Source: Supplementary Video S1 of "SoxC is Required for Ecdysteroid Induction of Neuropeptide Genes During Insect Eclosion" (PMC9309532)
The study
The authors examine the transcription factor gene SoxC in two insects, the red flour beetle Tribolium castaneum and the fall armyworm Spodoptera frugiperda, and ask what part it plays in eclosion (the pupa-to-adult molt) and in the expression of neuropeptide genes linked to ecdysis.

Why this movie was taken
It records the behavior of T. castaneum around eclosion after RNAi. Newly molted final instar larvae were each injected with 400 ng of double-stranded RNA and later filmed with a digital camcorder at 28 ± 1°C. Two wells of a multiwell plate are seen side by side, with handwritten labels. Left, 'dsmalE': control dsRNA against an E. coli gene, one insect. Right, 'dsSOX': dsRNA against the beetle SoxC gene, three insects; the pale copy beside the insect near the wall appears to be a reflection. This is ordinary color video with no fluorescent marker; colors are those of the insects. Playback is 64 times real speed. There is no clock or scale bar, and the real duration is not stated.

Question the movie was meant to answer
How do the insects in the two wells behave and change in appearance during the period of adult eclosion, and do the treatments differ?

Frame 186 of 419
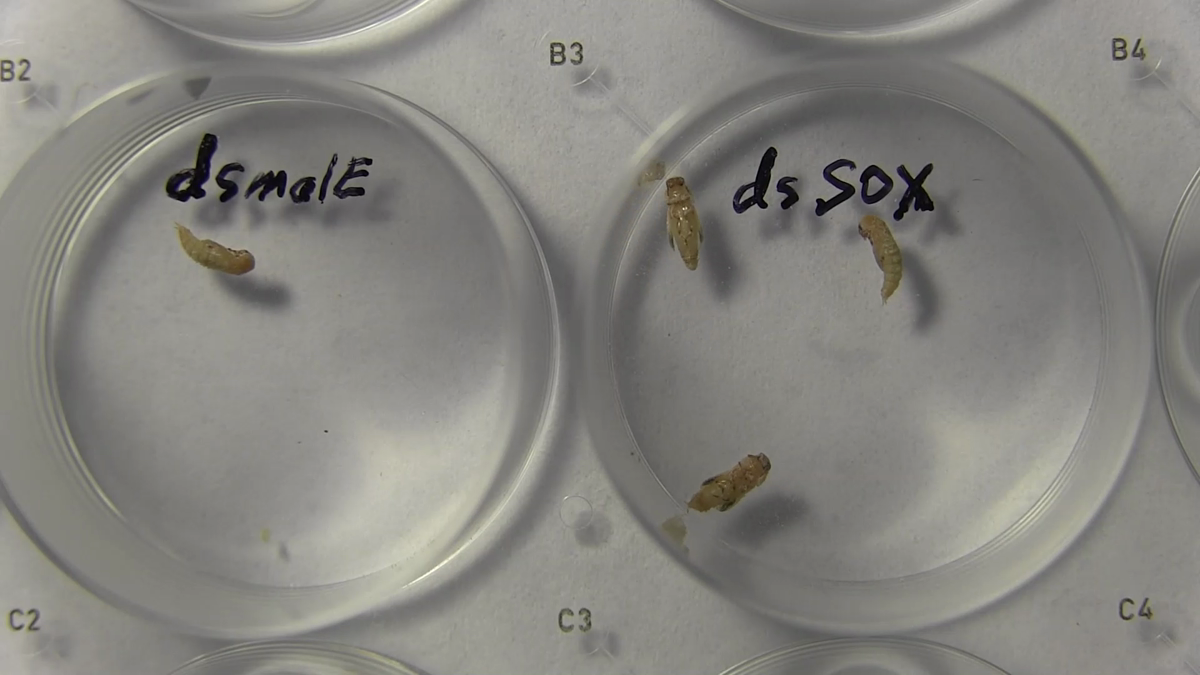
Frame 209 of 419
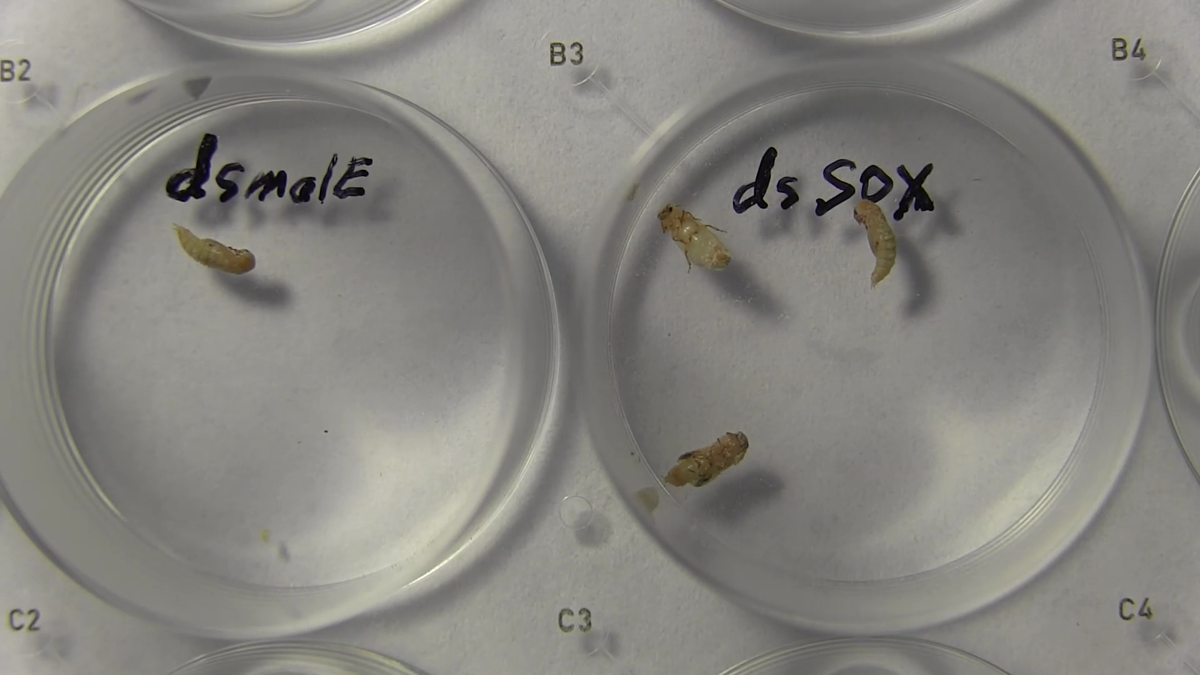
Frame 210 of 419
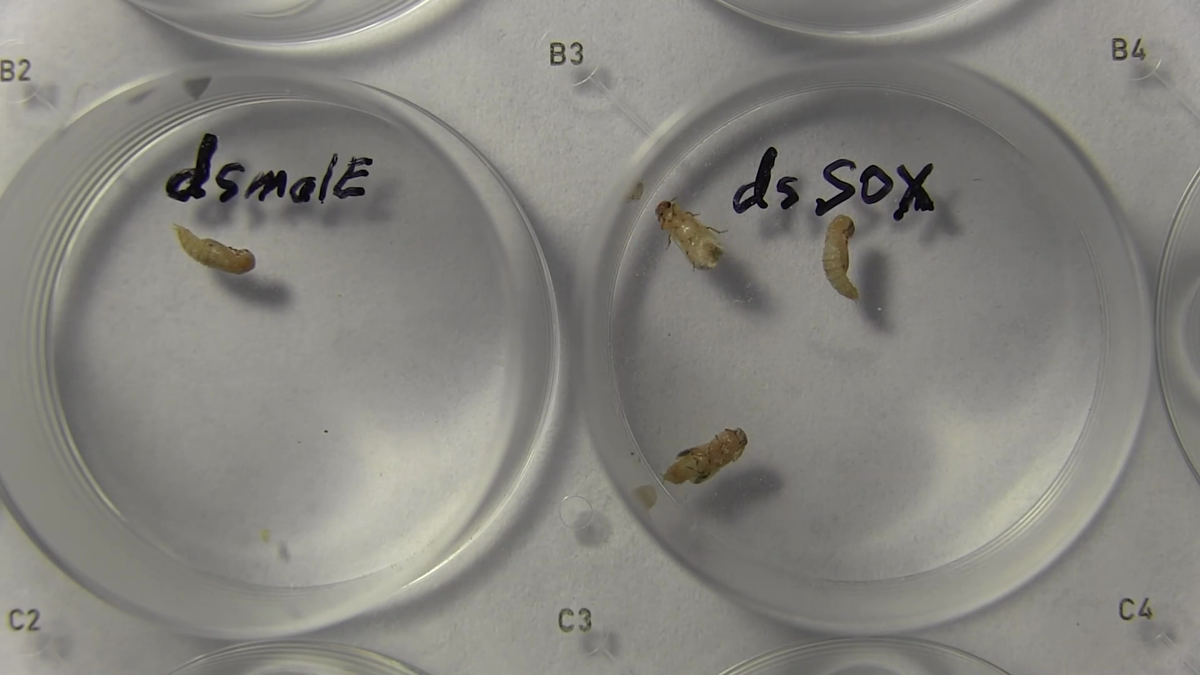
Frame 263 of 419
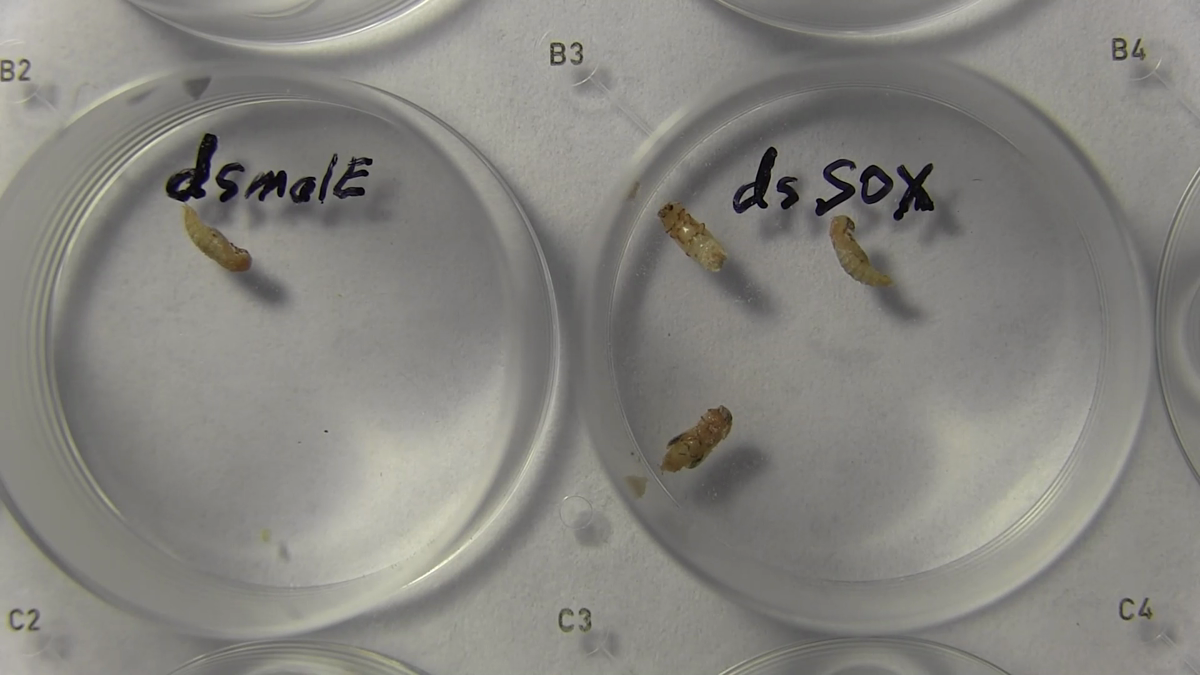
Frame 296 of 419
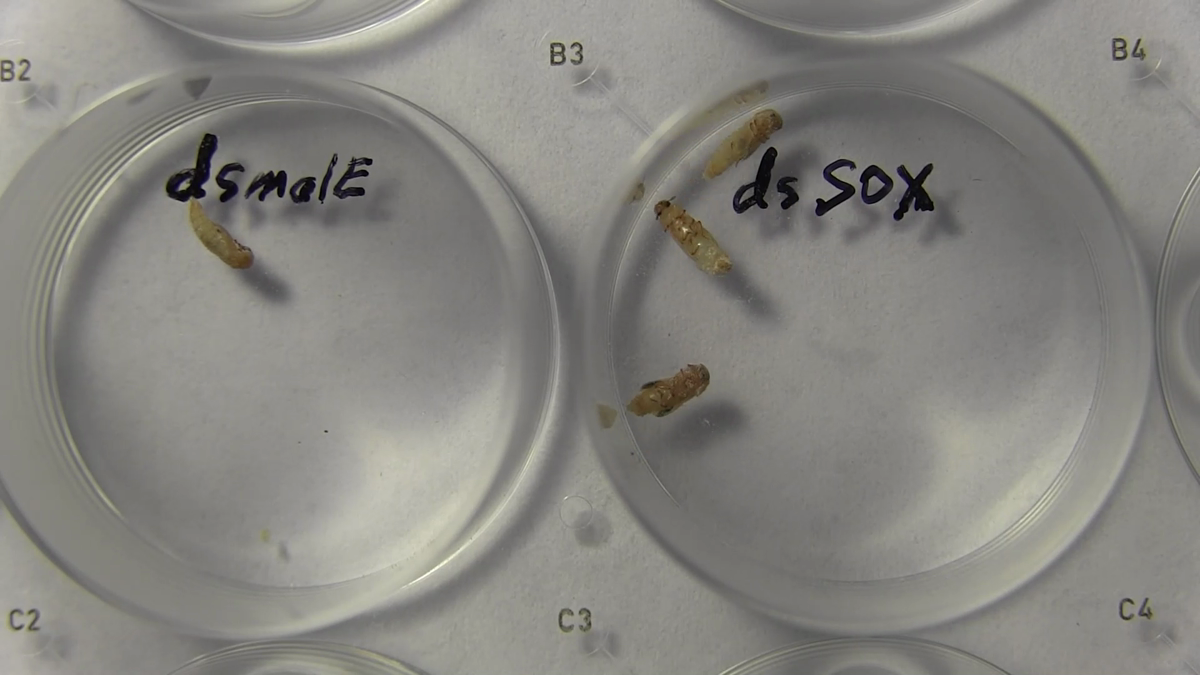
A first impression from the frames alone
Hindwings extend and are withdrawn while the old skin is still attached. Translucent membranes project past the tail at frames 215 and 227 and are out of sight by frame 239, yet the crumpled skin stays. In the control, the hindwings appear only after the skin is detached, and they remain out to the end. Wing extension therefore does not wait for complete shedding in this animal, which hints that it may be timed by an internal signal or by release of the wing cases rather than by completion of ecdysis. The visible spell ended in this animal; the control's was cut off by the end of the movie, so durations cannot be compared fully.

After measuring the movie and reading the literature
Half-stuck beetle briefly shows its wings
One of three SoxC-depleted flour beetles showed two translucent, probably hindwing, lobes for about 20 movie frames and then drew most of them from view while crumpled pupal skin stayed on its tail, but only after that skin had already cleared its wings.

The tests that would establish cause (close-ups, tail-restrained controls, hormone assays) cannot be run here; what follows is one animal out of three.

When a flour beetle leaves its pupal skin, the skin slides backward and the soft hindwings then stretch out behind the body before being folded. The first reader noticed that one SoxC-depleted beetle seemed to show and withdraw its hindwings while the old skin still sat on its tail.

The event is real in 1 of 3 dsSOX insects. The skin moved to the tail over frames 186-198 and never came off. One translucent lobe was absent at 210 and out at 211; its partner followed by 214-215. The gap between rearmost tissue and opaque tail was 4-5 px before, 19.5 px at 225-229, 7 px at 234-235 and 3-4 px from 252, so a rim outlasted the stated end. The control, 1 of 1, shed at 386, showed a first rim at 396-399, extended to about 407 and stayed out. No splice or repeated frame falls at the event.

The lobes are most likely hindwings: paired, smooth, dark-edged and reaching about as far as the control's outer wing outline. Against this, they are milkier and more separate, one appeared in a single frame, and a transparency test was undecided. Part of the change is abdominal: the tail shortened from 88 to 77 px as they appeared, and its re-lengthening made up about 40% of the later loss of view. Ragged translucent material seen from about 305 is unidentified. Withdrawal is seen; normal folding is not shown.

Complete shedding was probably not needed for wings to spread in this animal. An internal timer is untested. The skin had cleared the wings about 13 frames earlier, like the control's 10-13, and both siblings with enclosed wings showed no lobes, so simple release suffices. Abdominal contraction driving wing extension is known in flies and fits the shortened tail.

The paper reports incomplete shedding and abnormal wing expansion; Figure 2D shows tail-skinned insects with parted elytra and exposed membrane, and crumpled dissected hindwings, which speaks against full expansion. It does not describe the transient display. Other Tribolium RNAi papers report trapped adults or deformed wings without timing. Arakane et al. 2008 was not available. This is a modest new case of a known defect.

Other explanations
Timing rivals: 
1. Mechanical release, wings spread once skin leaves them. For: skin clear of the wings before the lobes; 2 of 2 insects with enclosed wings show no lobes; similar lag to the control. Against: nothing decisive. About 60%. 
2. Hormonal programme independent of full shedding. For: similar lag; wing expansion needs bursicon. Against: one animal per condition, no hormone measured, Bur transcript reduced by dsSoxC, no lobes in the 2 siblings. About 30%; compatible with 1. 
Identity rivals: 
3. Splayed soft elytra exposed by a shorter abdomen. For: milky, separate, tail shortens 88 to 77 px. Against: reach matches the control's outer outline better than its inner one. About 18%. 
4. Flaps of pupal wing cuticle. For: pupal wing cases beside the body at 184-190. Against: skin crumpled to the tail by 198; lobes are large, smooth, paired and move out and in. About 10%. 
5. Splice or compression. Against: no camera jump, about 20 frames long. About 1%. 
Withdrawal rival: 
6. Posture rather than folding. For: about 40% of the lost gap is tail lengthening; lobes also swing inward; ragged translucent material of unknown nature appears beside the abdomen from about 305 to 419. Against: lobe tips themselves recede about 7.5 px. Contribution is certain; sole cause about 20%. Normal wing folding is not shown.

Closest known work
Nearest: PMC9309532, the source (opened). Same: incomplete shedding with abnormal wings. Left as new: the transient spread and recession of wings in 1 of 3 insects with skin still on the tail. 
PMC4440208 (opened): TcCP30 RNAi in Tribolium, about 70% cannot shed; those that eclose have wrinkled, separated elytra; no wing timing. 
PMC11650714 (opened): TcSlbo knockdown in Tribolium, deformed wings and incomplete molting; no time course in passages read. 
PMC2942807 (opened): bursicon and rickets in Drosophila wing expansion; cites Arakane et al. 2008 on Tribolium EH, ETH, CCAP and bursicon, the likeliest place for a prior description, not found in open search and not read. 
PMC6936260 (opened): Drosophila post-eclosion programme; cites abdominal contractions as driving wing extension; not beetle, not tail-trapped. 
PMC9954269 (opened) and PMC9666433 (opened): Tribolium, nothing on this sequence in passages read.

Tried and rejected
First colour-threshold tracking of tail and lobe tips: too noisy, replaced by a check. Transparency test to separate hindwing from elytron: undecided because backgrounds do not match; the tip detector did not work on the bright control well either, so control extension rests on the montage and kymograph. Real durations from 30-frame compression pulses: not used. Splice as cause: rejected. Searches for a published time course of beetle wing extension against shedding: none found.

